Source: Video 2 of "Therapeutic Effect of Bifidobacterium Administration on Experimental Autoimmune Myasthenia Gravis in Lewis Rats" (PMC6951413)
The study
The authors give bifidobacteria or lactobacilli to rats with experimental autoimmune myasthenia gravis, and in culture test how bacteria-exposed dendritic cells interact with T cells specific for R97-116, a peptide of the rat acetylcholine receptor alpha subunit.

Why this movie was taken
By file number it is the control co-culture, in which bone marrow-derived dendritic cells (BMDCs) were loaded with R97-116 but not exposed to bacteria or TGFβ. Companion movies show those treatments; the frames carry no label to confirm the condition. R97-116-specific CD4+ effector T cells, labelled with the dye CFSE (green), were added to BMDCs on collagen-coated dishes. BMDCs have no fluorescent label and are seen only in differential interference contrast (grey), overlaid with green. Single panel, 20X objective, one frame every 30 s for 60 min. Methods give 1.31 µm per pixel (field about 670 µm wide); no scale bar or clock is printed.

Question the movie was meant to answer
How do the T cells move, or not move, among peptide-loaded BMDCs over an hour?

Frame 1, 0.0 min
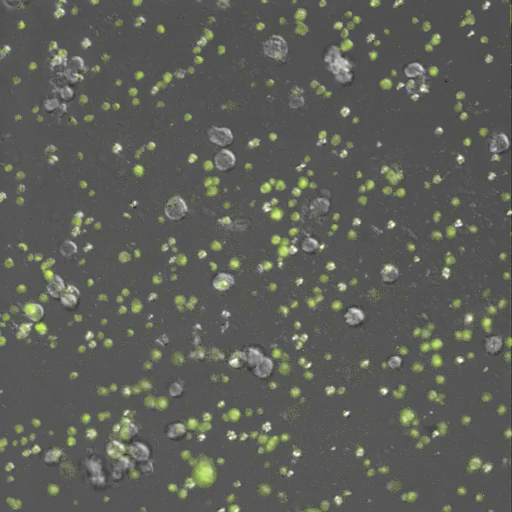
CD4+ effector T cells specific for R97-116 have been placed among dendritic cells that should display this acetylcholine receptor peptide on MHC class II. In other systems, T cells crawl at several µm per minute, scanning dendritic cells through brief contacts. When the T-cell receptor recognises its peptide, calcium rises, the T cell slows and rounds up, and an immunological synapse can hold the pair together for minutes to hours. The hour ahead tests whether these T cells scan, stop or stay put. Because CFSE binds proteins inside the cell, it tracks T cells but does not report activation.

At the start, the T cells are mostly separate, compact and round, about 10 µm across, with few obviously elongated into a crawling shape. Many lie well away from any BMDC, so antigen contact cannot explain all the rounding; recent plating or weak adhesion to collagen may. Dim, granular cells are possibly damaged. The unlabelled BMDCs, roughly 20–30 µm across, sit singly or in clumps, also rounded and without evident long dendrites. Some T cells touch them, and CFSE overlies several BMDCs, which could mean a T cell lying on top or engulfed labelled material. One frame cannot separate stable synapses from chance contacts.

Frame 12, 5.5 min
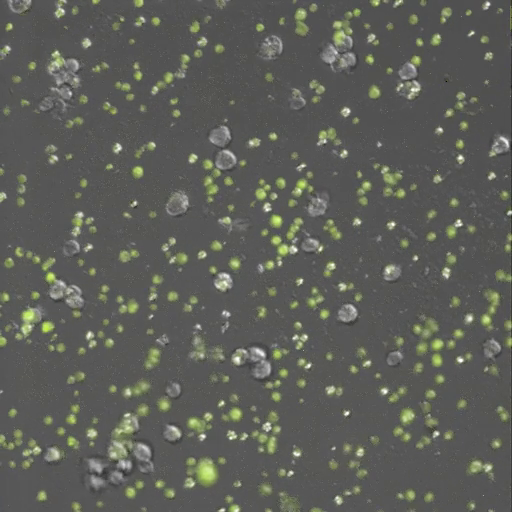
The T cells split into two behaviours: many smooth, round cells travel, while most bright, granular ones stay almost exactly where they were. The granular cells are therefore probably stuck to the collagen and possibly dying, rather than arrested by antigen, since many touch no BMDC. About a quarter of the T cells move more than 10 µm, at roughly 3 µm/min, and over nine in ten of these go toward the same side of the dish. Random scanning would scatter them in all directions, so weakly attached cells are probably being carried or rolled by slow flow or a slight tilt. The field itself is steady, since fixed T cells do not shift with them.

Some T cells remain beside BMDCs throughout, including a bright one at the edge of a BMDC pair. Five minutes of contact could be an early synapse or mere adhesion. At a neighbouring BMDC, the CFSE-bright body shifts from over it toward its edge, favouring a T cell resting on top over engulfed material. BMDCs also move several µm and change outline, so they may contribute to encounters. No general clustering around them is evident.

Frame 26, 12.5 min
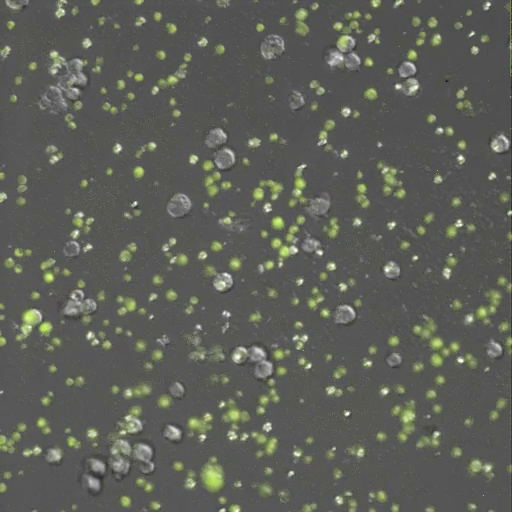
The T cells continue to be carried more than they search, and one contact that looked like a candidate synapse has ended. The bright T cell beside the BMDC group at the left barely moves, while the BMDCs shift away by roughly 20 µm and rearrange; the gap opens within the first couple of minutes and persists. A firm synapse would probably have dragged the T cell along, so this was more likely brief touching or chance proximity. The BMDCs travel against the common direction of the moving T cells, so they are probably crawling under their own power.

By contrast, CFSE still overlies the neighbouring BMDC after 12.5 min, which fits a longer-lived pair, though adhesion without recognition or uptake of labelled material remains possible. BMDCs are also remodelling their own groups: cells at the lower edge of the upper-left clump flatten and its footprint ends broader, while the lower clump opens out.

Most T cells remain round, the granular ones stay fixed, and nearly all of those that move more than 10 µm still go the same way. Several isolated BMDCs attract no T cells, so peptide loading has not yet produced widespread arrest on BMDCs.

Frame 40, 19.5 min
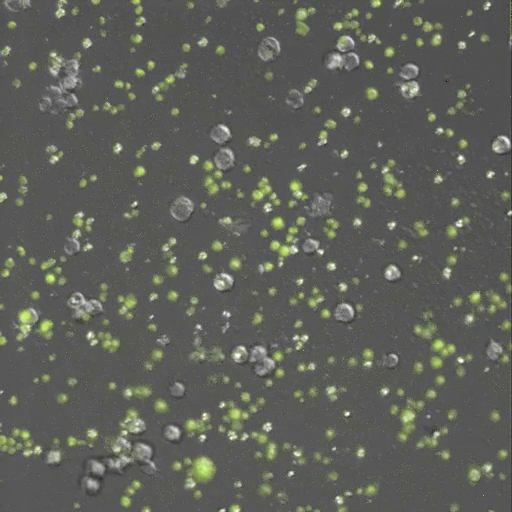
The dendritic cells are now the more dynamic partners in shape, while T-cell groups form by pile-up rather than by attraction to BMDCs. Near the centre, a rounded BMDC loses its crisp outline and becomes a broad, granular patch, and a BMDC in the lower-left clump turns ragged and flatter late in the interval. Both probably reflect spreading on collagen as actin pushes out thin lamellae, although membrane damage could look similar. A smaller BMDC nearby instead becomes more compact, so this is cell-by-cell remodelling rather than a shared response.

T cells do not converge on the spreading cells. Several smooth ones gather beside a pair of fixed granular cells with no BMDC touching them, collecting on the side from which the drifting T cells arrive. The fixed cells therefore probably act as passive obstacles, and T-cell groups need no dendritic-cell hub. One small T cell does stay at the edge of the lower BMDC of the upper-central pair, a lasting contact that could be a synapse or simple adhesion.

CFSE still overlies the far-left BMDC, extending that association to nearly 20 min, but persistence alone cannot separate a synapse from adhesion or uptake.

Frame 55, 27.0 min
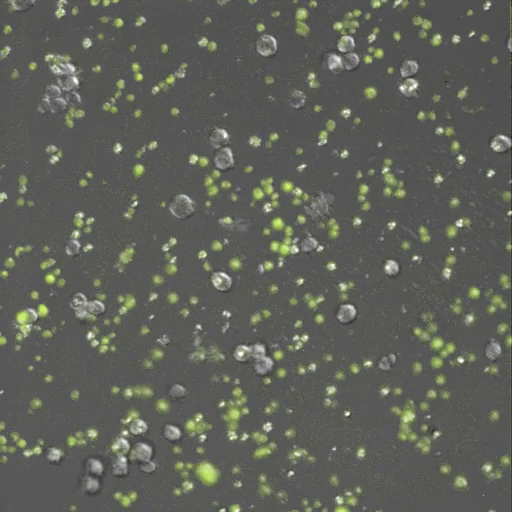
The dendritic cells are reshaping reversibly, which points to active actomyosin contraction and protrusion. In the lower-left clump, the BMDC that had looked ragged regains a smooth, rounded outline, and a neighbour pulls in its extension. This makes membrane damage a less likely explanation for that cell. Near the left edge, a BMDC trio bunches tightly by about 21–23 min, then opens again by 26–27 min without separating. In contrast, the granular patch near the centre stays flat, so stable spreading and damage both remain possible there.

One T-cell encounter deserves following. The bright T cell that already lay close to the far-left BMDC moves about 20 µm around that cell's perimeter, touching or nearly touching it from about 21.5 min, while CFSE still overlies the BMDC's opposite side. Its distance from that CFSE body stays near 27–29 µm, and its path runs across the common drift, so crawling along the BMDC surface fits well, though a pull from the BMDC could also move it.

A bright T cell beside the upper-central BMDC pair, there since the start, instead leaves by about 25–27 min toward a fixed granular cell. Elsewhere, T cells keep drifting one way or shift within small groups, and several isolated BMDCs still recruit none, so antigen-driven clustering is not evident.

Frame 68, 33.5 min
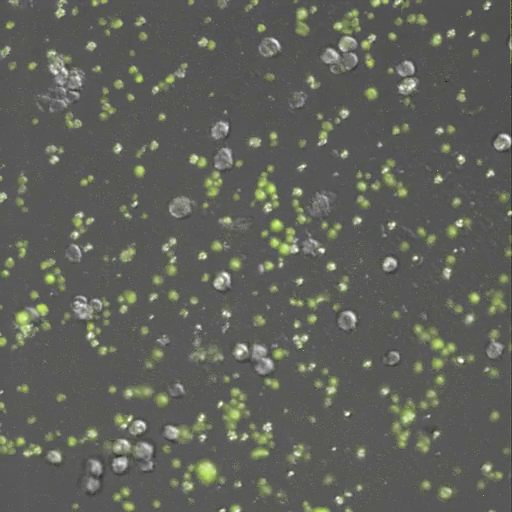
Antigen-driven arrest is still not general, but a few T cell–BMDC contacts outlast brief scans. The bright T cell that travelled round the far-left BMDC stays beside it for these 6.5 min, shifting only a few µm, and CFSE persists on the opposite side, so one BMDC may hold two T cells. Staying close to one BMDC for over half an hour while other T cells drift past favours real adhesion, but does not show that peptide is recognised. By 33.0–33.5 min the BMDC's crisp rim starts to fade, so the partner itself is changing.

In the lower left, a blurred CFSE-labelled group shifts roughly 15 µm to abut a BMDC by about 28–29 min and remains there. It moves with the common drift and settles on the BMDC face turned toward the oncoming T cells, so the BMDC may simply have stopped it. Its blur suggests overlapping or out-of-plane cells, so actual contact is uncertain.

The left BMDC trio again bunches by 30–31.5 min, then loosens, strengthening the case for actomyosin contraction with retained cell–cell adhesion. Elsewhere, one BMDC pair separates, while a small BMDC beside the central T cells turns ragged, probably through ruffling or spreading, although damage remains possible.

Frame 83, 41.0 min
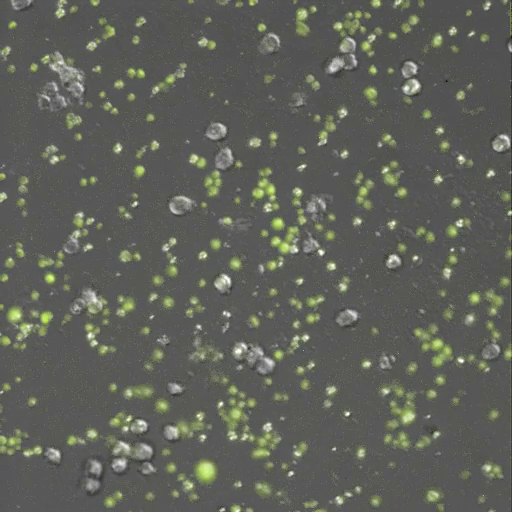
The strongest candidate for a T cell–dendritic cell synapse has broken up, so lasting antigen-driven arrest is again hard to find. By about 34.5 min the BMDC between the two bright CFSE bodies at the far left is no longer distinct. The larger body then moves about 12 µm away and looks rounder, and the separation of their centres rises from about 28 µm to about 42 µm by 36.5 min. The BMDC may have flattened, lysed, slipped beneath the larger body or moved out of focus. This weakens the earlier suggestion that it stably held two T cells. The larger body, a little under 20 µm across, could be an enlarged T cell or a BMDC carrying CFSE.

BMDCs keep reshaping: the left trio stretches by 36–37 min, then folds into a taller clump that abuts or overlaps a CFSE-labelled cell, and two isolated BMDCs become oval, probably through cortical contraction or polarisation. The central granular patch regains surface relief by 41 min, favouring a live, spread cell over damage. The blurred CFSE group still abuts its lower-left BMDC after about 12 min. Almost every T cell that moves more than 10 µm still follows the common drift, and most others stay round in place or within small groups.

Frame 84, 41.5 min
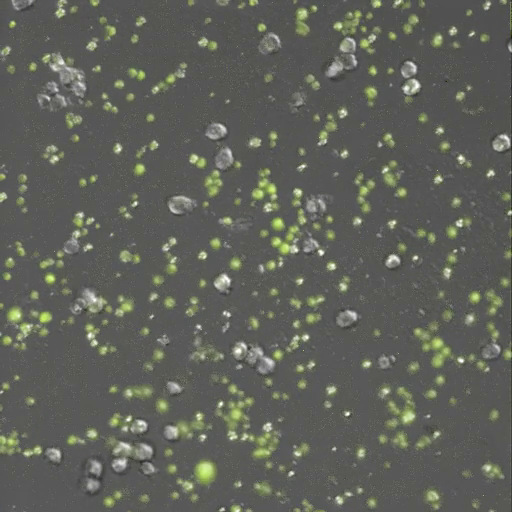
Half a minute brings no new arrest or clustering. The T cells keep making small moves while the contacts already in place hold. Most smooth, round T cells shift by less than a cell diameter, and the few that move farthest, roughly 4–7 µm, scatter in direction with only a slight excess along the common drift. Half a minute is too short for that drift to stand out over local jitter. The larger steps imply brief speeds around 10 µm/min, within the range known for T cells in lymph nodes [PMC4865483]. Because these cells stay round with no visible leading edge, though, passive movement of weakly attached cells is at least as likely.

The two bright CFSE bodies at the far left remain about 40 µm apart, with no sign of re-pairing. The blurred CFSE group still abuts its lower-left BMDC.

Two BMDCs change outline slightly: the isolated oval one tapers at one end and a small one in the lower left becomes more angular. This is probably continued cortical actin remodelling, but one step cannot show whether it will last.

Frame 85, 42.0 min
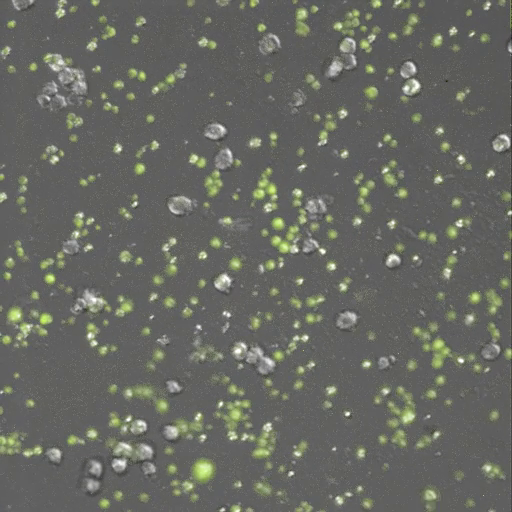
Another half-minute brings no new T-cell arrest, while the dendritic cells keep reshaping where they stand. The isolated BMDC that had tapered is already rounder, with a more scalloped rim, so the taper was brief. A small BMDC in the lower left becomes slightly more ragged. Outline changes this fast fit cortical actin ruffling and contraction. The whole image brightens between these two frames, so finer changes in surface texture or apparent height, as in the left trio, cannot be read as biology.

Most T cells move less than a cell diameter, and a few smooth, round ones step about 7 µm. About three in four of the longer steps have a component along the common drift of the preceding 41 min, while some neighbours shift the opposite way or stay put. Weakly attached cells are therefore probably still being carried, on top of any crawling. None of these steps creates a clear new BMDC contact.

One T cell stays beside the central BMDC trio, but this interval is too short to distinguish a synapse from simple adhesion.

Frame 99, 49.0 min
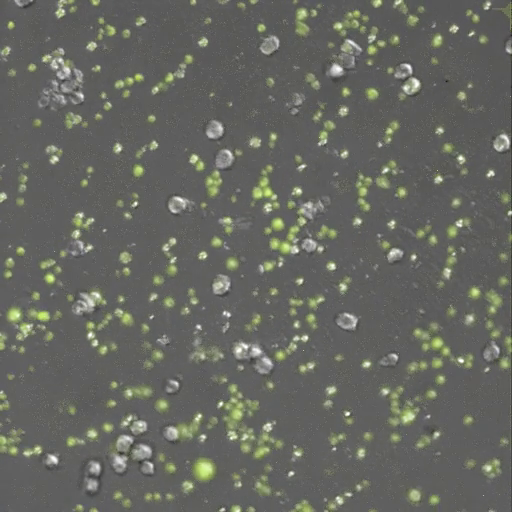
The dendritic cells keep cycling between contracted and extended shapes, while a few T-cell associations last without recruiting more T cells. One isolated oval BMDC rounds up by about 46.5 min, another shrinks to a compact body with a trailing lobe, and a third develops a pointed end late in the interval. The small BMDC beside the central T cells, ragged earlier, is smooth and round again, which makes damage less likely and reversible ruffling or spreading more likely. Its granular neighbour elongates but keeps most of the relief it had regained, which also favours a live cell.

The T cell beside the central BMDC trio stays there for these 7 min, and the blurred CFSE group has now adjoined its lower-left BMDC for about 20 min. The first has hardly moved since the start, so it is probably anchored to the collagen rather than held by the BMDCs, which shift around it. Another T cell slides about 20 µm past an isolated BMDC, touching its rim from about 44–45 min, in the direction of the common drift. CFSE also still overlaps the left trio as it refolds. Most T cells remain round, and nearly all that travel more than 10 µm go the same way, so general antigen-driven arrest on BMDCs remains unsupported.

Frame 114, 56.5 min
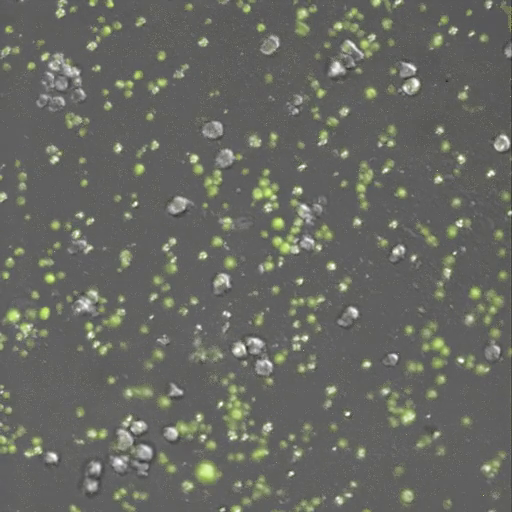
The dendritic cells keep remodelling their cortex close to the end of the hour, and one of them now comes up against a T cell. One small lower-left BMDC, round at 50 min, tapers by 51.5 min and is three-cornered by 53 min, broadly holding that shape afterward. One corner points toward a neighbouring T cell, and their edges appear to meet between about 54 and 56.5 min as their centres close from about 29 to 21 µm, with both cells moving a few µm. This could be a BMDC protrusion reaching a T cell or a chance approach; the T cell is blurred, so it may lie at another height. The granular BMDC near the centre sharpens into compact lobes, so its earlier flattening is reversible and lasting damage is less likely. Another BMDC draws its trailing lobe into a broader body, and the pointed isolated one becomes two-lobed.

The central BMDC trio loosens, widening the gap to the T cell that stays in place beside it, and the blurred CFSE group still adjoins its lower-left BMDC after about 28 min. The T cell that slid along an isolated BMDC is now separate from it. These few contacts could be simple adhesion. Most other T cells stay round, and those that travel still follow the common drift, so widespread antigen-driven arrest has no clear support.

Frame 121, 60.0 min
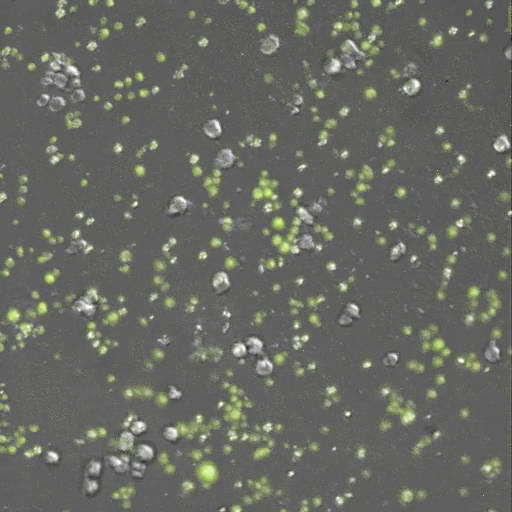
The T cells finish the hour without widespread arrest on dendritic cells, and the fastest ones still look carried rather than crawling. In the lower left, a dim, round T cell that had been drifting slowly speeds up and glides about 60 µm in 3.5 min, roughly 18 µm/min, while granular neighbours stay fixed. Most of the other T cells that move more than 10 µm go the same way, as they have all hour. Their shared direction and round shape favour loosely attached cells borne along above the collagen, so speed alone is a poor guide to motility here.

BMDCs keep reshaping. The upper cell of the top-right pair loses its crisp relief between about 59 and 59.5 min, becoming a dim, granular patch. Rapid spreading, loss of membrane integrity or a change in height could explain this. The three-cornered BMDC turns ragged and lobed while the blurred T cell at its edge stays apposed, and another BMDC at the right edge becomes pear-shaped.

That pair, the T cell near the central trio, the small T cell bordering the upper-central pair and the blurred CFSE group, now beside its BMDC for over 31 min, remain the lasting exceptions, but none is proven to be a synapse.

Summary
CD4+ T cells sample dendritic cells by brief contacts. In other systems, dendritic cells loaded with much peptide make them stop and form a synapse, whereas lower doses give brief, mobile contacts that can still signal [PMC6743022]. Here most T cells were already round at 0 min, including many far from any BMDC, so rounding did not mark recognition. From the first minutes to the end, smooth T cells that travelled went overwhelmingly one way, usually at about 2–4 µm/min, while granular ones stayed fixed, probably stuck or dying. This looks like passive drift of weakly attached cells. Several contacts broke: one candidate opened soon after 5.5 min, and the far-left T cell–BMDC association, in which a T cell had moved round the BMDC's edge, was lost by about 34.5 min. A few lasted, including a small T cell bordering the upper-central BMDC pair and a blurred CFSE group that adjoined its BMDC from about 28 min. Some T-cell groups built up against fixed cells facing the drift. BMDCs were the livelier partners, crawling against the drift, bunching, spreading and rounding again, probably through actomyosin.

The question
The movie answers this partly. Over successive intervals, about 92% of T-cell moves longer than 10 µm (355 of 384) had a component in one common direction, and roughly half the T cells hardly moved. T cells neither converged on BMDCs nor visibly slowed beside them: about 32% of those within 8 µm of a BMDC moved more than 4 µm in 2 min, against about 26% of distant ones. Many isolated BMDCs still lacked T cells at 60 min (compare 0, 19.5, 41 and 60 min). A few associations lasted, but simple adhesion would look the same, and the T cell near the central trio hardly moved all hour while BMDCs came and went beside it. The drift, shared with the BBmix companion movie but not evident in the TGFβ one, points to the chamber rather than to antigen and masks active motility. Without an activation reporter or a no-peptide control, peptide-dependent behaviour cannot be judged.

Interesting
First, BMDCs repeatedly contract and re-extend; the left trio bunches and opens, and the central granular BMDC flattens and regains relief. This could reflect adhesion turnover or environmental sampling. I am confident of the shape changes, less so of the cause. Imaging LifeAct-expressing BMDCs with and without myosin II inhibition would test it.

Second, T cells group without a BMDC hub, some on the upstream side of fixed granular cells. Passive trapping of drifting cells is the simplest explanation, with T-cell adhesion or shared peptide as alternatives. I am confident of the drift, moderately sure of the trapping. Levelling the dish, tracer beads, LFA-1 blockade and BMDC-free cultures would separate these.

Third, a few CFSE bodies far exceed T-cell size, including one roughly 30 µm across near the bottom that persists all hour. It could be a BMDC carrying T-cell material, a T-cell aggregate or a defocused cell. The explanation is uncertain; confocal stacks with CD11c and CD4 staining would settle it.

